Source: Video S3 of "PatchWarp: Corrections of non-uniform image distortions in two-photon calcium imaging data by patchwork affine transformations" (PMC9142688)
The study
The authors develop software that aligns the frames of long two-photon calcium recordings from the cortex of awake, behaving, head-fixed mice. It has two steps: a rigid step that shifts each whole frame in x and y, and a warp step that splits the field into overlapping patches and fits an affine transformation (translation, rotation, scaling, shearing) to each.

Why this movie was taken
It is an example axon session for comparing the processing steps. Axons of basal forebrain cholinergic neurons are imaged in primary motor cortex through a glass window. Chat-Cre mice received AAV-hSyn-FLEX-axon-GCaMP6s in the basal forebrain; the greyscale signal is axon-GCaMP6s, brighter when calcium rises. Both panels show the same recording: left, rigid correction only; right, rigid plus warp correction (15 × 15 patches). The caption identifies debris in the bottom right corner. Acquired at about 29 Hz, smoothed in time (Gaussian, σ = 50 frames) and sped up; session 19 min, clock in minutes at bottom left. No scale is given.

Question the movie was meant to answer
Do the axons keep their positions in the field over the session, is this the same everywhere in the field, and does it differ between the two panels?

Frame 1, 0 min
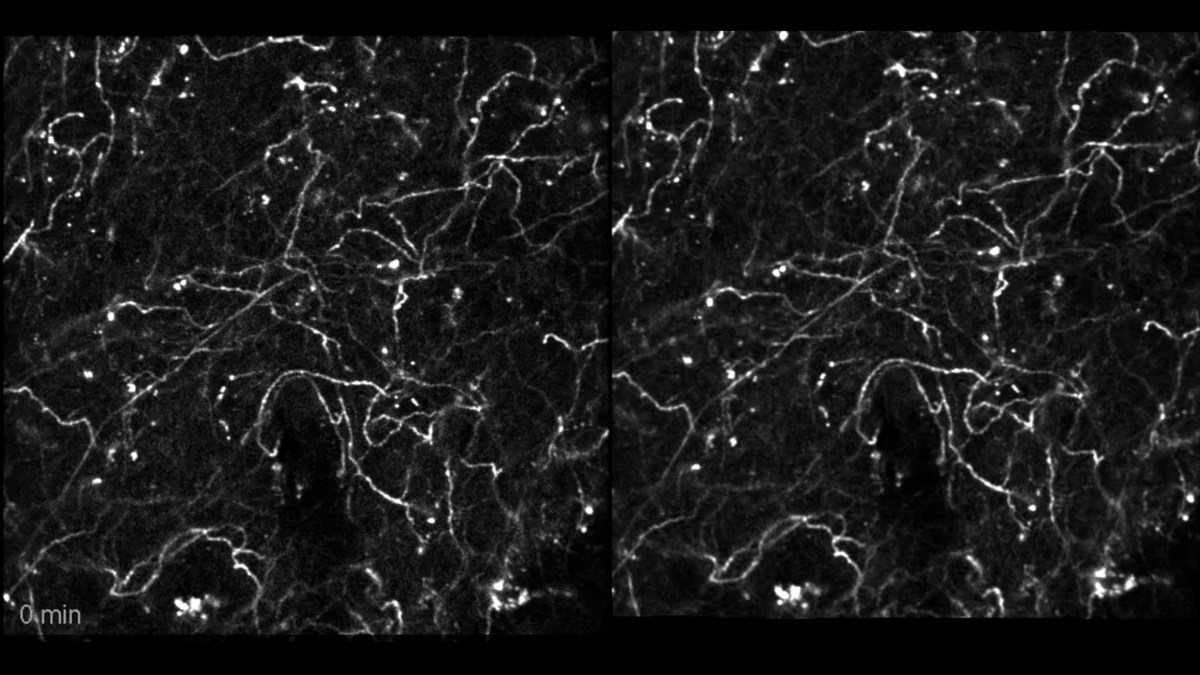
Cholinergic neurons in the basal forebrain send long, thin, branching axons into motor cortex, where they release acetylcholine from varicosities strung along their length. In other work these axons become active with arousal and movement. Here Cre-dependent axon-GCaMP6s labels only the cholinergic fibres, so their brightness combines sensor content with calcium, and the surrounding neurons, glia and vessels stay dark.

At the start, the axons form a loose mesh of straight runs, loops and branch points, many beaded with bright spots that are probably varicosities or fibres crossing the focal plane. One axon arches around a dark, unlabelled zone, probably a blood vessel or its shadow. A single frame cannot separate active axons from well-labelled ones, and smoothing over a few seconds blurs brief transients. The very bright clump toward the lower right corner is in the area the caption identifies as debris, so I would not read it as axonal activity.

The living brain is soft: movement, pulsation and slow changes in tissue or vessel volume can shift or deform it beneath the window. The test is whether these axons, used as landmarks, move together, which a rigid shift can correct, or differently from place to place, which needs local warping. Both panels now show the same arbor with nearly the same layout, a baseline for later comparison.

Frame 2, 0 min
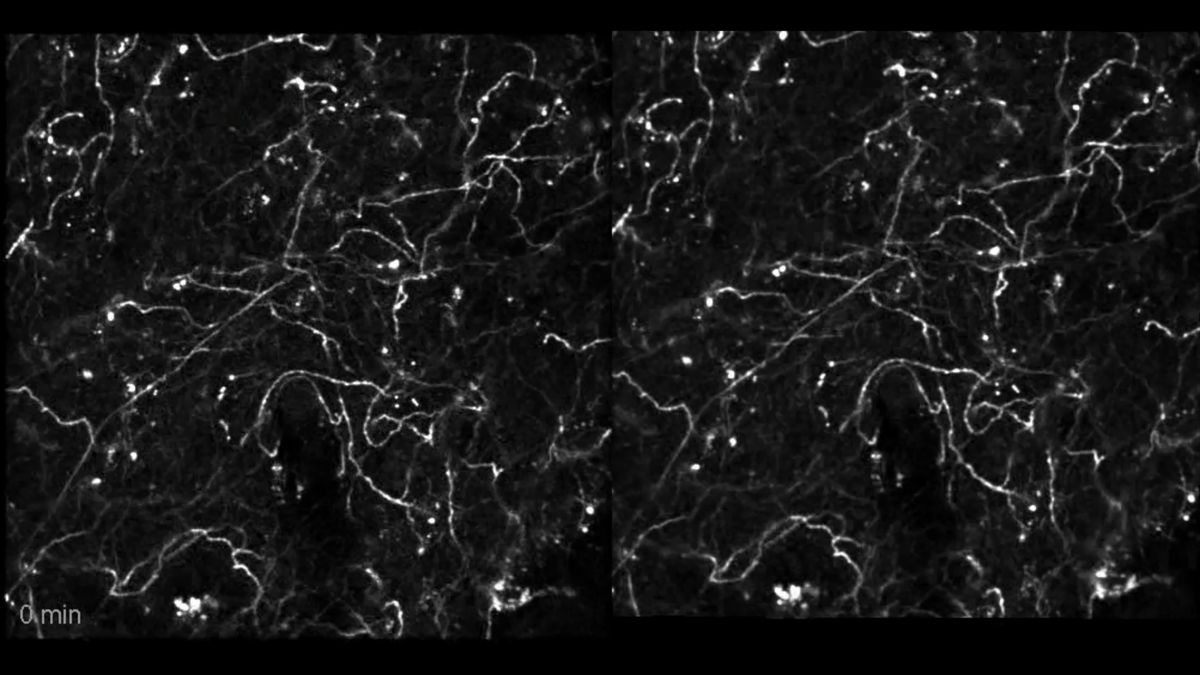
The tissue under the window probably starts to deform slightly, because the axons at the two sides of the field move about 0.2% farther apart. The shift is too small to see by eye, is similar in both panels, and leaves the cholinergic arbor's arch, looped branches and hooked fibre with almost the same layout. So far warping gives little measurable benefit. In the rigid-only panel the image border shifts slightly, which suggests that the tissue also moved a little as a whole and the rigid step compensated.

The more visible change is axon-GCaMP6s brightness, and it is partly selective. The thin fibre descending from the hook and a faint fibre crossing toward it dim, while a short branch below the looped axons and beads at the edge of the dark zone stand out more. Both panels show this, so warping did not create it. Calcium could be falling in some axons and rising in others, but a slight depth shift, which neither correction can undo, would look the same. The background is also less grainy, probably from the temporal smoothing, so it does not report lower activity.

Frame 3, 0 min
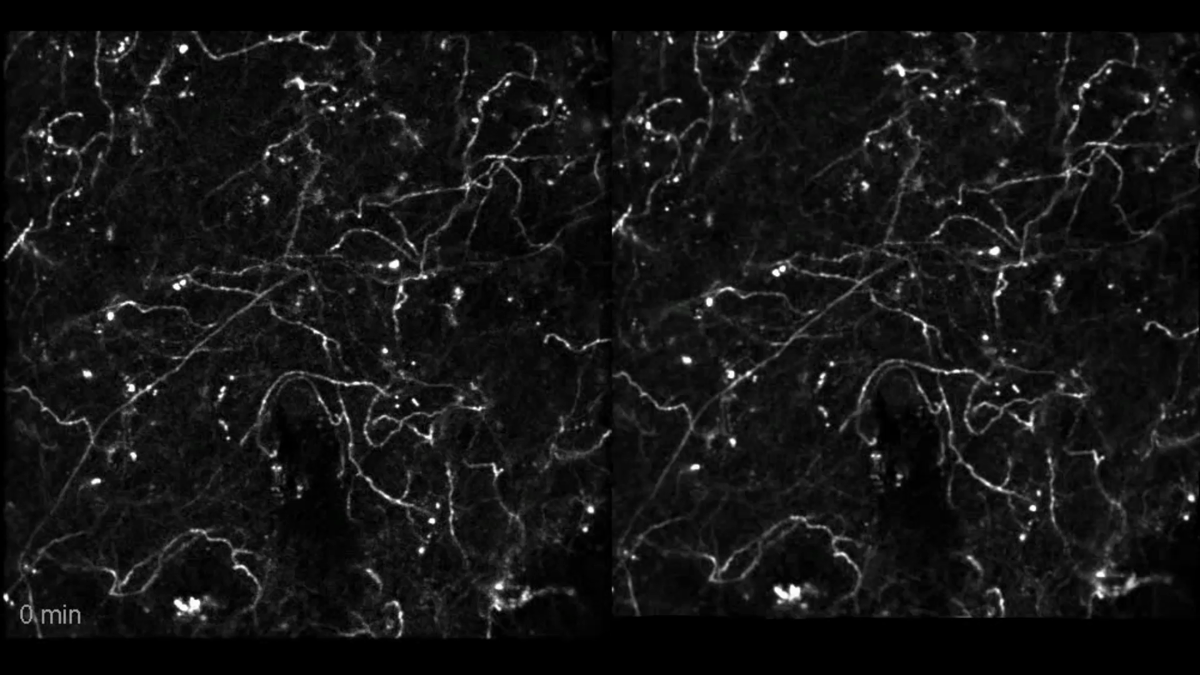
The tissue probably keeps deforming unevenly by a very small amount, and the two panels begin to differ. In the rigid-only panel the sides of the field have spread by about 0.4% since the start, and the tissue around the arch and dark zone moves slightly toward the debris edge; in the warped panel the spread is about half as large. The eye misses this, because the arch, the loops and the hooked fibre still look the same.

Most of the cholinergic arbor dims, and so do compact bright clumps and the background, so a general loss of signal such as early bleaching could contribute as well as falling calcium. Which stretches of axon stand out has also changed. A short side branch of the long axon running away from the arch is sharper, while the straight diagonal axon, the arch's inner lower end and a second strand of the paired axons beyond the dark zone have faded. Near the lateral edge, a curved fibre appears where a more upright one was clear before.

Fibres trading places, and opposite changes along connected ones, fit best with the cortex moving slightly in depth, bringing some segments into the focal plane as others leave it. Both panels show this, as expected, because neither correction can restore depth.

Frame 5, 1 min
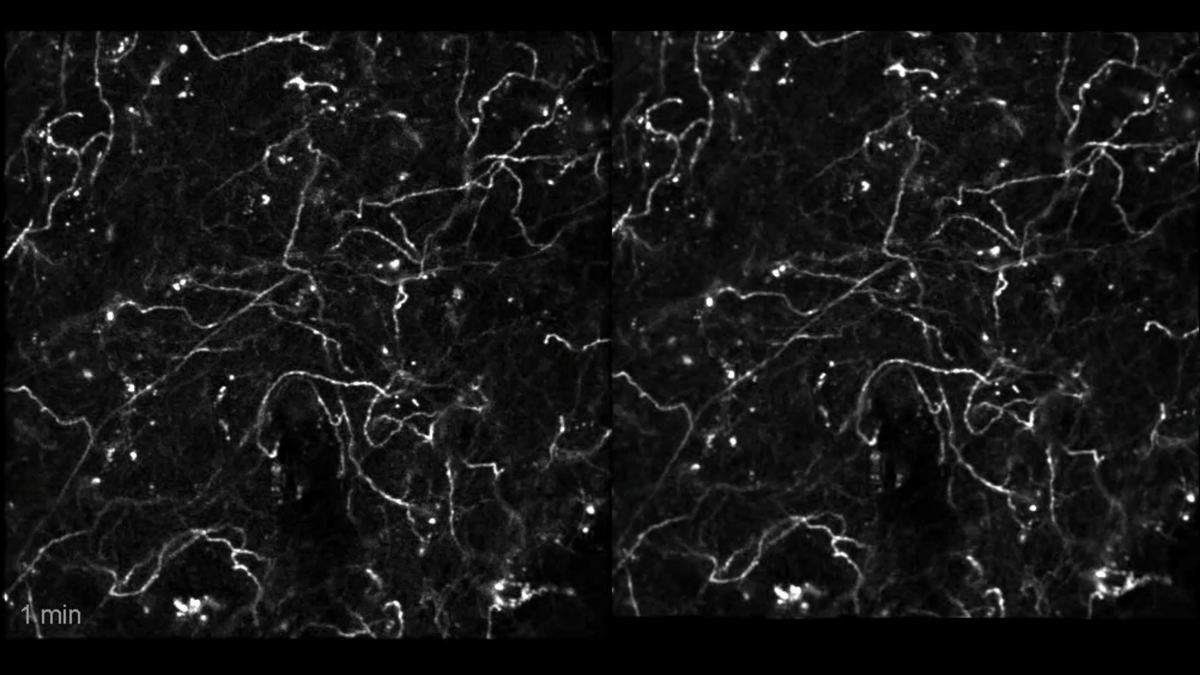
The cortex has probably moved in depth again, so the focal plane now cuts the cholinergic arbor at a different level. The change comes mostly late in the interval. At the arch's descending end, the outer limb fades while the inner one, curling toward the dark zone, brightens. The axon leaving the arch now bends downward near its tip, where a straight continuation was visible before. The long straight diagonal axon dims along its lower part, while the upright fibre above it becomes continuous. Near the lateral edge, the upright fibre replaces the curved one, reversing the earlier swap.

That reversal suggests back-and-forth tissue movement rather than axons growing or retracting, which would be unlikely within about a minute. Calcium may also be rising in some brightened fibres, but these frames cannot separate it from refocusing.

A second, smaller motion runs within the plane. In the rigid-only panel the two sides of the field have now spread about 0.5% apart since the start, whereas in the warped panel the spread holds near 0.2%, so warping is now removing it. Tissue relaxing under the window could do this; so could a slow change in scan width.

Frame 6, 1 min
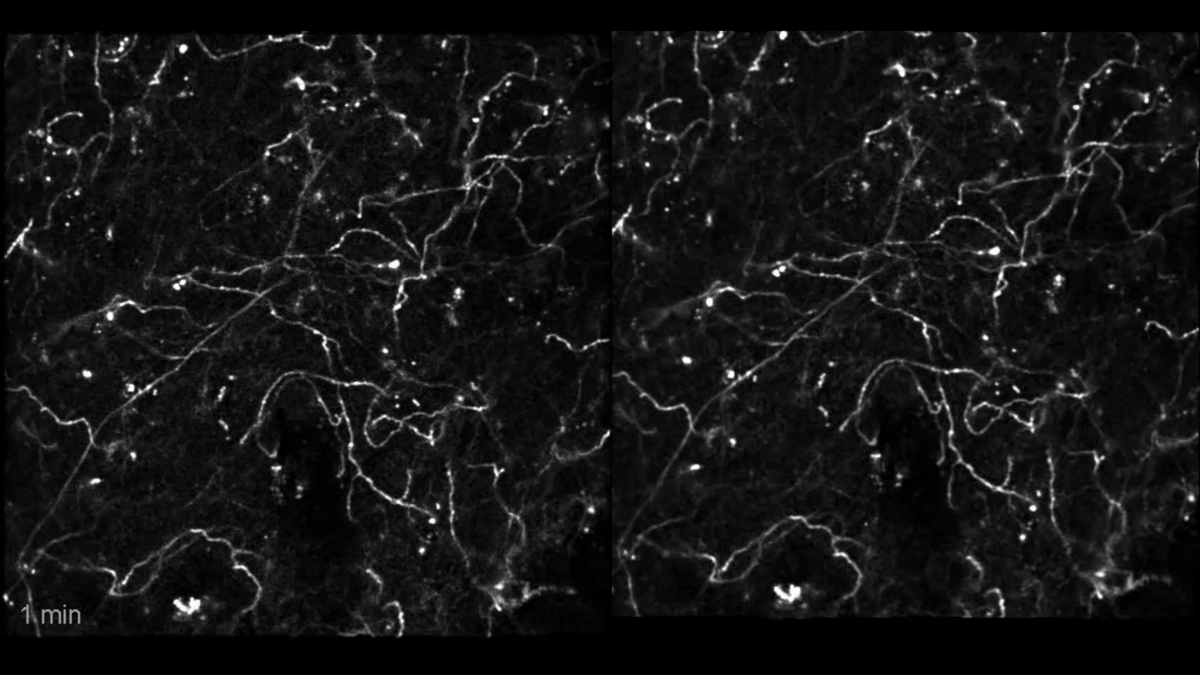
The cortex has probably moved back toward its earlier depth, because the cholinergic arbor has undone most of the last swap. The arch's outer descending limb is bright again while the inner, curling limb fades. The axon running away from the arch regains its straight continuation and an upright side branch, and loses its downward bend. The lower part of the long diagonal axon recovers as the upright fibre above it dims, and near the lateral edge the curved fibre replaces the upright one.

The bright material in the debris area also dims and changes shape. Debris should not carry calcium signals, so this favours a focal shift over changing axonal activity, although calcium may still contribute in some fibres. The same swaps appear on both sides, because warping cannot restore axons that leave the plane.

Within the plane the axons move little in this step. The rigid-only panel gains only about 0.1% of further side-to-side spread, and the warped panel less than that, so the sideways deformation is slowing while depth dominates what is seen.

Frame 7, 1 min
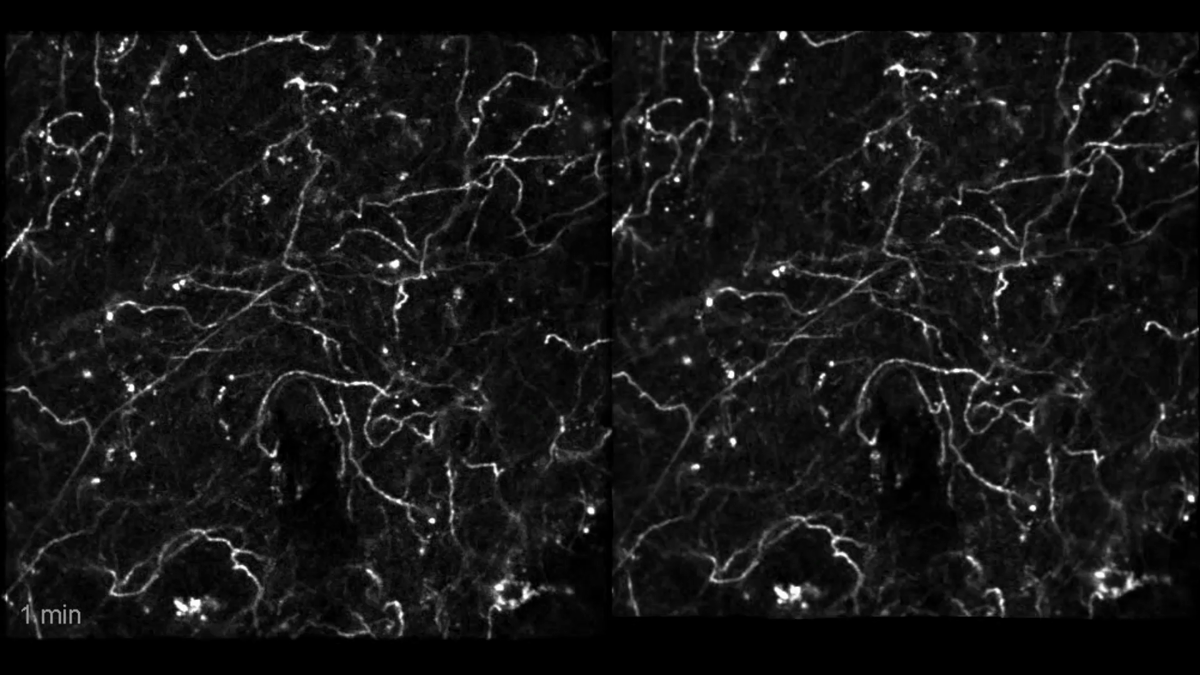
The cortex has probably shifted in depth again, back toward the level it reached one swap earlier, because the cholinergic arbor shows nearly the same set of segments. The arch's inner, curling limb brightens as the outer one fades, and the axon leaving the arch loses its upright side branch and bends downward at its tip. Farther away, the long diagonal axon's lower part fades, the fibre above it becomes continuous, and the upright lateral fibre replaces the curved one.

The debris also brightens and changes shape, which again points to refocusing rather than calcium. The repeated return to similar views, with each swap complete between samples about 20 s apart, suggests tissue moving between two preferred depths, perhaps with the mouse's posture or movement, though behaviour is not shown.

The arch, loops and bead keep their places during this step to well under a pixel in both panels, so this displacement is mainly axial. The rigid-only panel keeps the sideways spread it had already gained, about 0.6% since the start, while the warped panel stays near 0.2%.

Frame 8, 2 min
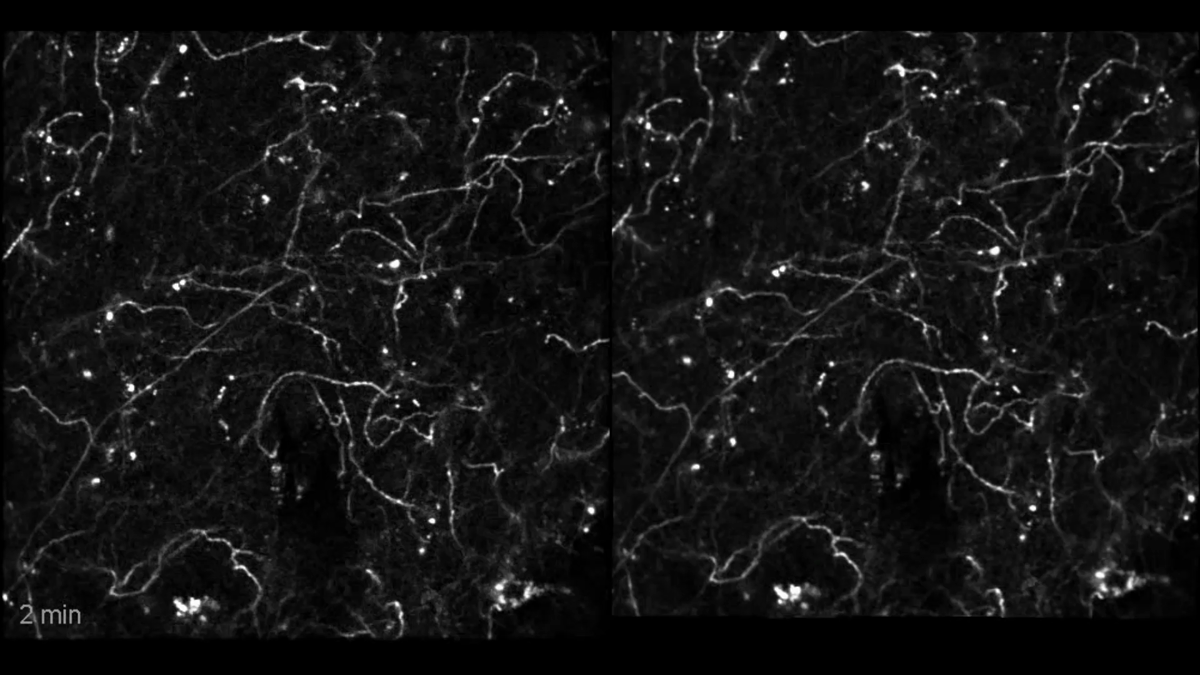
Most cholinergic axons dim together over this interval, which could reflect falling axonal calcium but could also be a general loss of signal. The arch, the looped fibres beside it and the short kinked branch above them lose roughly a sixth to a third of their brightness in both panels while their paths remain traceable. That differs from the earlier swaps, in which whole segments replaced one another. A shared decline would suit a drop in cholinergic drive after a more active period, but behaviour is not shown.

The controls are not clean. The debris area dims as well, by about a tenth on average, and its brightest part shrinks, although it should not respond to calcium. The whole field, background included, has also been losing brightness since the start, as early bleaching would cause. A small depth change is likely too, because the arch's inner, curling limb fades more than its crown while the outer spur changes little. Calcium is therefore only one possible cause.

The arch, loops and neighbouring beads hold their places during this step in both panels, so there is no new in-plane deformation to separate them.

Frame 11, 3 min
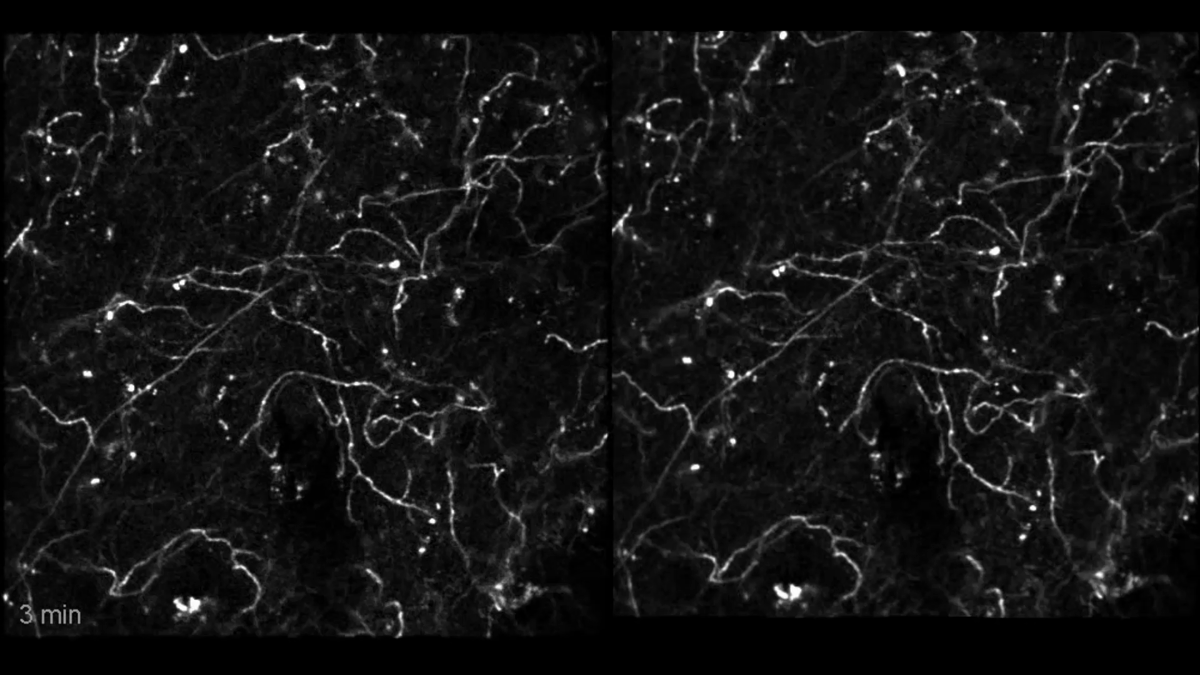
The cortex has probably shifted in depth again, because the cholinergic arbor returns to the alternate set of segments seen earlier. The same view holds for most of the interval and the swap comes late. The arch's inner, curling limb fades as its outer limb sharpens, and the axon descending beside the dark zone regains its upright side branch and straight continuation. The angular branch beyond the loops dims while its descending continuation brightens, and the lateral upright fibre gives way to the curved one.

The same late swap reaches distant parts of the arbor: near the far border, one upright axon fades as a straight oblique fibre appears. The debris also changes shape, which favours refocusing. The descending axon brightens too, so rising calcium may contribute, and last interval's dimming need not mean a lasting fall in cholinergic activity.

The arch, loops and beads hold their places to within half a pixel during this step in both panels, so the displacement is again mainly axial and warping cannot undo it.

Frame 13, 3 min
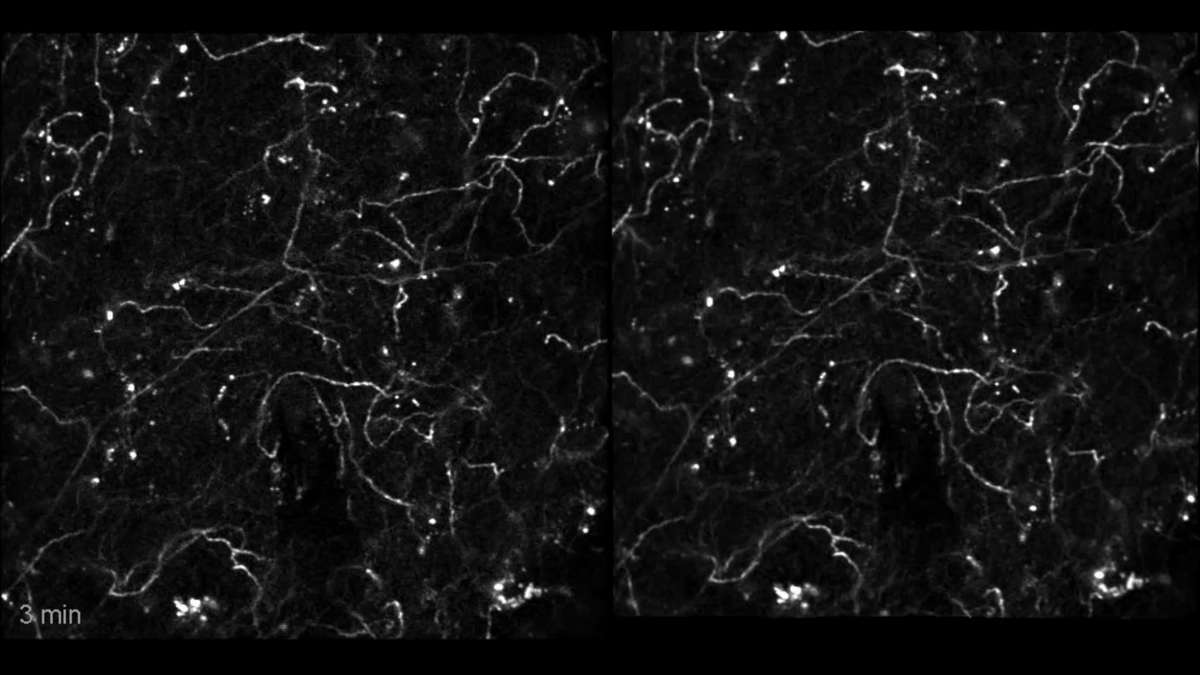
The cortex has probably moved in depth once more, returning the cholinergic arbor to the alternate view. Early in the interval the arch's outer limb stays bright while its inner, curling limb begins to strengthen, so both are visible together. Later the outer limb fades and the inner one dominates. That overlap fits the focal plane passing through an intermediate level, rather than one axon bending into a new shape.

The same late change reaches distant fibres: the descending axon beside the dark zone loses its upright side branch and turns down at its tip, the continuation below the angular branch disappears, and the far diagonal axon fades as the fibre above it becomes continuous. The debris brightens and spreads while many axons dim, so a calcium change alone cannot explain the pattern, although falling axonal calcium may contribute.

The arch's crown, loops and beads hold their places during this step in both panels, so the swap is axial and warping does not change it.

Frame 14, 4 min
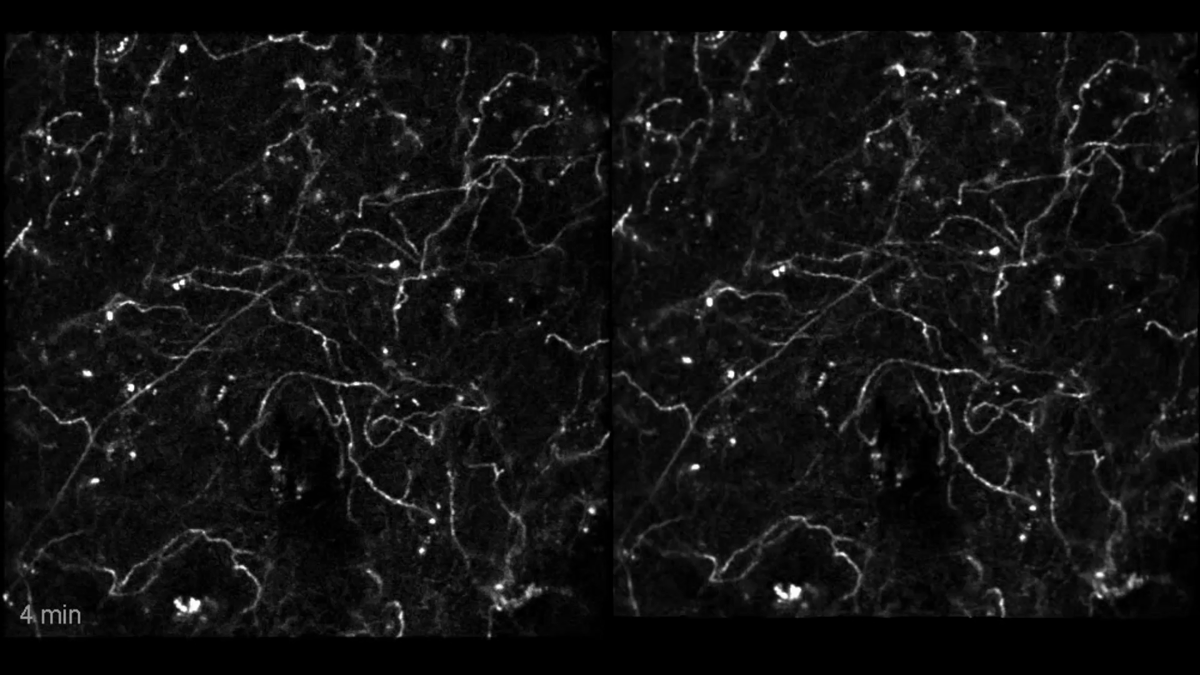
The cortex has probably moved in depth again, bringing the other set of cholinergic segments back into the focal plane. The arch's outer limb is bright again and its inner, curling limb is faint but still traceable. The axon descending beside the dark zone regains its upright side branch and straight continuation, and the angular branch again continues downward toward the debris. Farther away, the long diagonal axon becomes continuous as the upright fibre above it fades, and the curved lateral fibre replaces the upright one.

The debris dims and changes shape while the descending axon brightens, so refocusing explains the pattern better than calcium alone. The rigid-only panel's border also shifts slightly, suggesting that a small sideways movement of the whole tissue, already corrected, accompanied the depth change.

The swap itself moves the axons by less than half a pixel within the plane in either panel. Since the start, however, the sides of the field have spread about 0.8% apart in the rigid-only panel and about 0.3% in the warped one, so warping holds the axons' places better even though it cannot restore depth.

